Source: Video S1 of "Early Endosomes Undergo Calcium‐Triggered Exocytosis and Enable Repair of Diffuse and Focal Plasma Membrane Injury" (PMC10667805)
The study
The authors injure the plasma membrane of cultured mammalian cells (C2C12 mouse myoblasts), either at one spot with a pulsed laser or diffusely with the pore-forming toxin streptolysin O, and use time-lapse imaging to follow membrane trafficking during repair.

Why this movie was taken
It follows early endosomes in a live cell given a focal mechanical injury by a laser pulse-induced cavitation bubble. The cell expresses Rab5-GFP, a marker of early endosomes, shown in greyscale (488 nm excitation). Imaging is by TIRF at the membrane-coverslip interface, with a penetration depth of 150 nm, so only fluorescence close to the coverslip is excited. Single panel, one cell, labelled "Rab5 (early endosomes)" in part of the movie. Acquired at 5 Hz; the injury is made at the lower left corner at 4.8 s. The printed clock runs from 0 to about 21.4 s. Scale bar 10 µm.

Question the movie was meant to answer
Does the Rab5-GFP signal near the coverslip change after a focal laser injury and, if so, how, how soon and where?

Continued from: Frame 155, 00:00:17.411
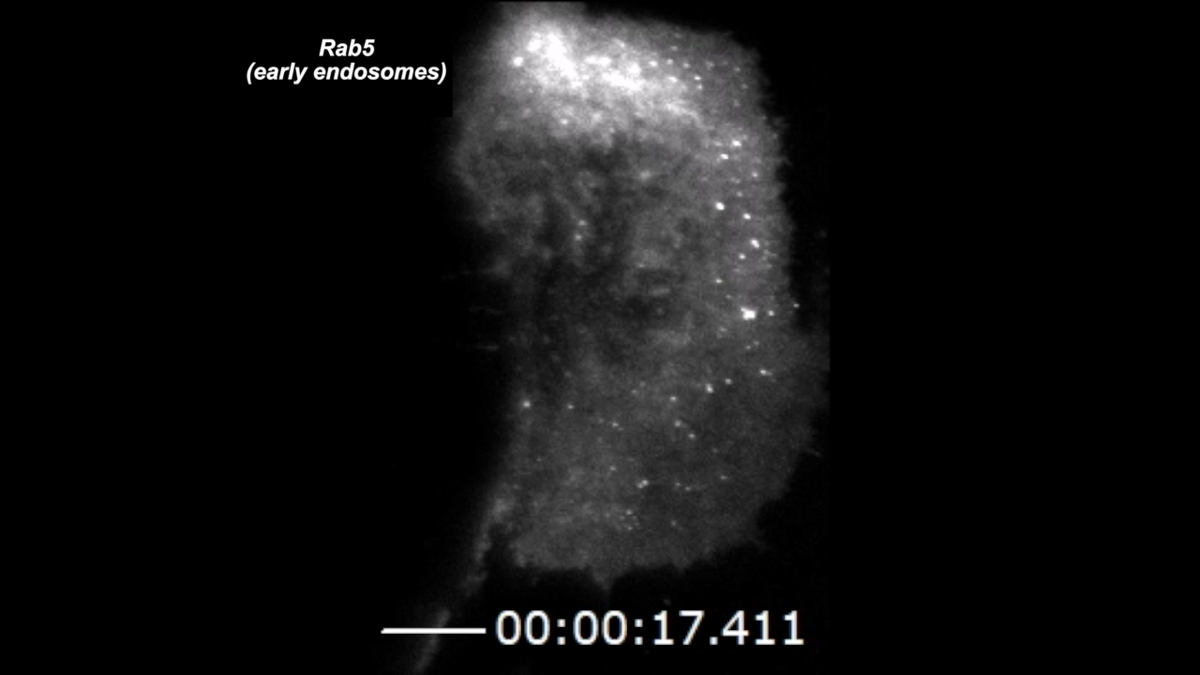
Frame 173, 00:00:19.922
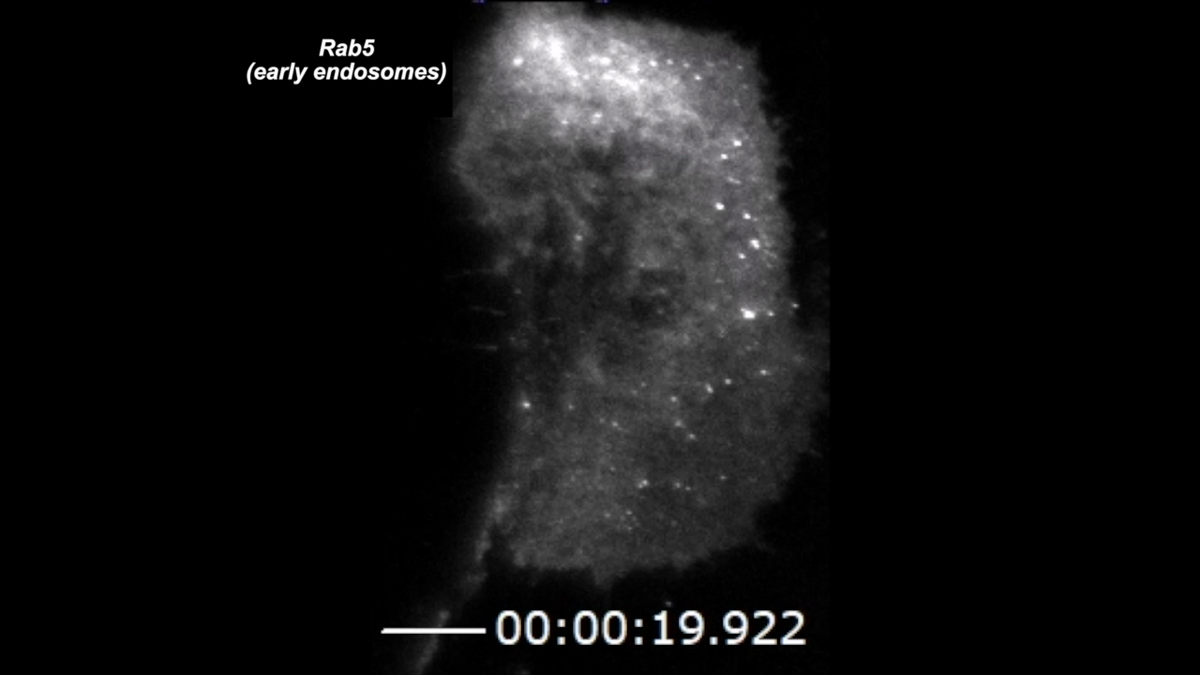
The injured cell has nearly reached a new steady state. The largest remaining change is in the far-end cluster, which loses Rab5-GFP signal gradually over 2.5 s. As its saturated core contracts, more discrete endosomes become visible at its margins, including a flickering one on its inward side that brightens again, perhaps by moving closer to the membrane. Survival of these puncta again argues against wholesale fusion of the cluster, but slow Rab5 release, retreat from the coverslip and relaxation of a local squeeze remain possible.

The thin margins of the cell do the opposite. The fine fibres beyond its concave edge, the thin flank margin and the strand left by the torn process are all gaining faint diffuse signal. Rab5-GFP reaching the plasma membrane or closer contact with the coverslip could each do this.

One member of the central pair is lost while its partner persists, so isolated losses continue among neighbours. Most flank and wound-side endosomes stay in place, as expected for a tethered, resistant subset. Scattered sites that lost their puncta have not broadly refilled, so recovery, if it occurs, takes longer than 15 s. The torn edge still gathers no endosomes.

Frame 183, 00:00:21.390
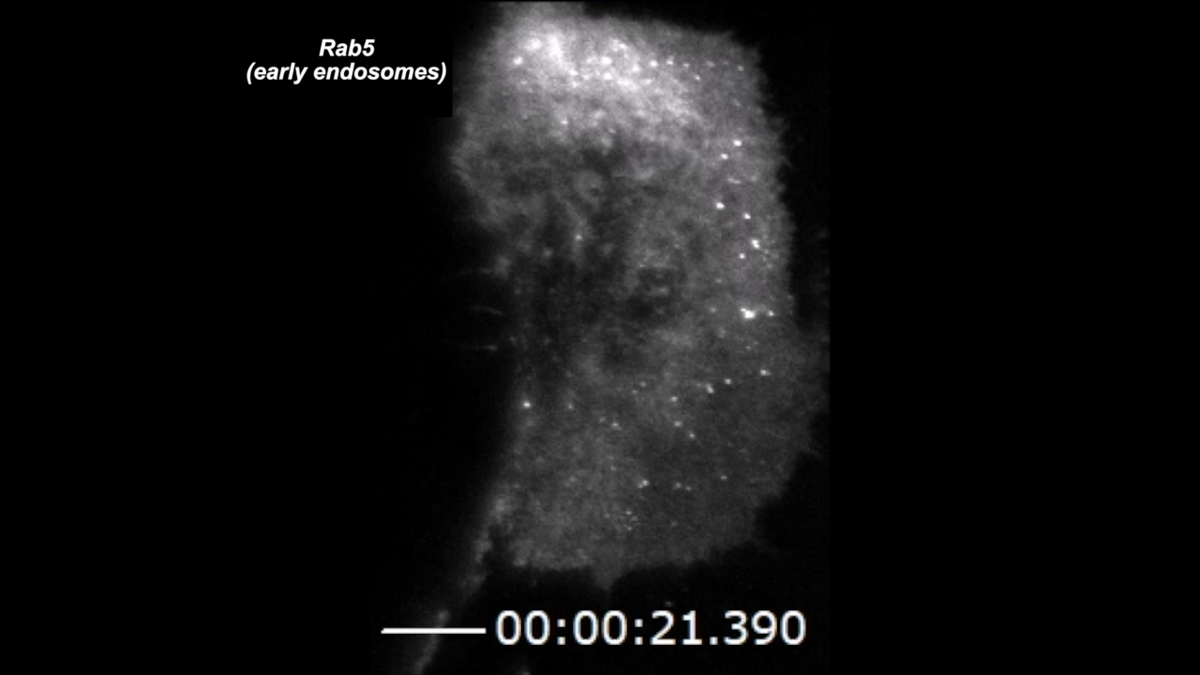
The injured cell ends the movie in a nearly steady state, about 16.5 s after the tear. The decline of the far-end cluster has almost levelled off: its overall signal holds while its last saturated spots shrink, leaving small endosomes distinct. The flickering endosome on its inward side fades back into haze. An isolated punctum at the flank edge, which had arrived at about 17 s, also disappears after roughly 3.5 s, so brief visits to the cortex continue. Most flank and wound-side endosomes keep their positions and brightness, and the edge fibres and torn strand remain brighter than just after injury.

Overall, focal injury produced a rapid, selective loss of Rab5-GFP puncta that reached the far end of the cell within about 3 s, continued to about 10 s, and was followed by slower loss from the dense clusters. Of the brighter puncta present just after the tear, about nine in ten are lost 30-47 µm away but only about half within 20 µm. A spreading calcium signal is the likely trigger, but it was not imaged. Plasma membrane fusion, Rab5 release and retreat from the coverslip remain unseparated; a lumenal or pH-sensitive cargo marker could test for fusion. The torn edge never gathers endosomes, and depleted areas do not broadly refill. Whether the membrane has resealed cannot be judged from Rab5.

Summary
Before injury (filmed 0-1.9 s; the clock then skips to 4.8 s), the myoblast holds hundreds of Rab5-GFP early endosomes nearly still beside its basal membrane, densest at the far end and along one flank. At 4.8 s the laser tears the process, which loses most of its signal, probably mechanically. Within about 0.5 s diffuse Rab5 starts rising 25-35 µm from the wound, and by 6.5 s puncta are fading in place well beyond it. The response spreads at roughly 10 µm/s and reaches the far end, about 50 µm away, by about 7.3 s. A spreading calcium signal is the likely trigger, but it was not imaged.

The dense far-end clusters first brighten and blur together (about 6.5-10.5 s, the core until about 12 s), then dim from their margins until about 20 s, when separate puncta are visible within them. Elsewhere, loss slows after about 12 s, leaving a stationary subset. At 21.4 s most lost puncta have not been replaced. In endothelial cells, early endosomes fuse with the plasma membrane during repair and their disappearance follows the calcium wave [PMC10161044]. The same could supply membrane here, but Rab5 release or retreat from the coverslip could also explain the loss.

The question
Yes. Focal injury is followed by a rapid, widespread but selective loss of Rab5-GFP puncta near the coverslip. It is clear within 1.7 s (6.5 s versus 4.8 s), reaches the far end within 3 s (7.6 s), is extensive by 10.1 s and persists at 21.4 s. Of the brighter puncta present just after the tear, about 90% are lost 30-47 µm away but only about half within 20 µm. The far-end clusters brighten before declining (10.1 and 14.9 s). No endosomes gather at the torn edge. In endothelial cells, by contrast, the loss stayed close to the wound [PMC10161044].

The movie answers whether, how soon and where clearly for this cell, except that losses beside the wound fall partly in the unfilmed 3 s. It answers how only partly: puncta vanish and haze rises, but fusion, Rab5 release and retreat remain unseparated. In the study's companion movie, the calcium ionophore ionomycin, without a laser tear, also removes most puncta, and a dense cluster again brightens before fading. That supports calcium as a sufficient trigger. One cell, a short baseline and no calcium-free control still limit cause and generality.

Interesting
1. Fine fibres and edge spikes become visible. Thin projections show beside the mid-body's concave edge from about 7.6 s and brighten to the end, as do the thin flank margin and the torn strand, while much of the body dims or levels off. Such structures hold little cytosol, so Rab5-GFP may have reached the plasma membrane; closer contact with the coverslip could also reveal them, and video compression may hide faint fibres in the earliest frames. Confidence: high for the brightening, low for the cause. Test: co-image a membrane dye and cytosolic fluorescent protein.

2. The far-end clusters brighten before they fade. Endosomes may be pressed down or recruited, or may load Rab5, before responding. Confidence: high for the sequence, low for the mechanism. Test: alternate TIRF with widefield imaging, add a calcium sensor, and inhibit myosin II.

3. A stationary subset survives among vanishing neighbours, proportionally most within 20 µm of the wound, where calcium should be highest. These endosomes may lack fusion machinery or calcium sensors, or be more mature. Confidence: high for survival over 16 s, low for identity. Test: co-image EEA1, Rab11 or synaptotagmin-7, with pH-sensitive lumenal cargo to detect fusion.

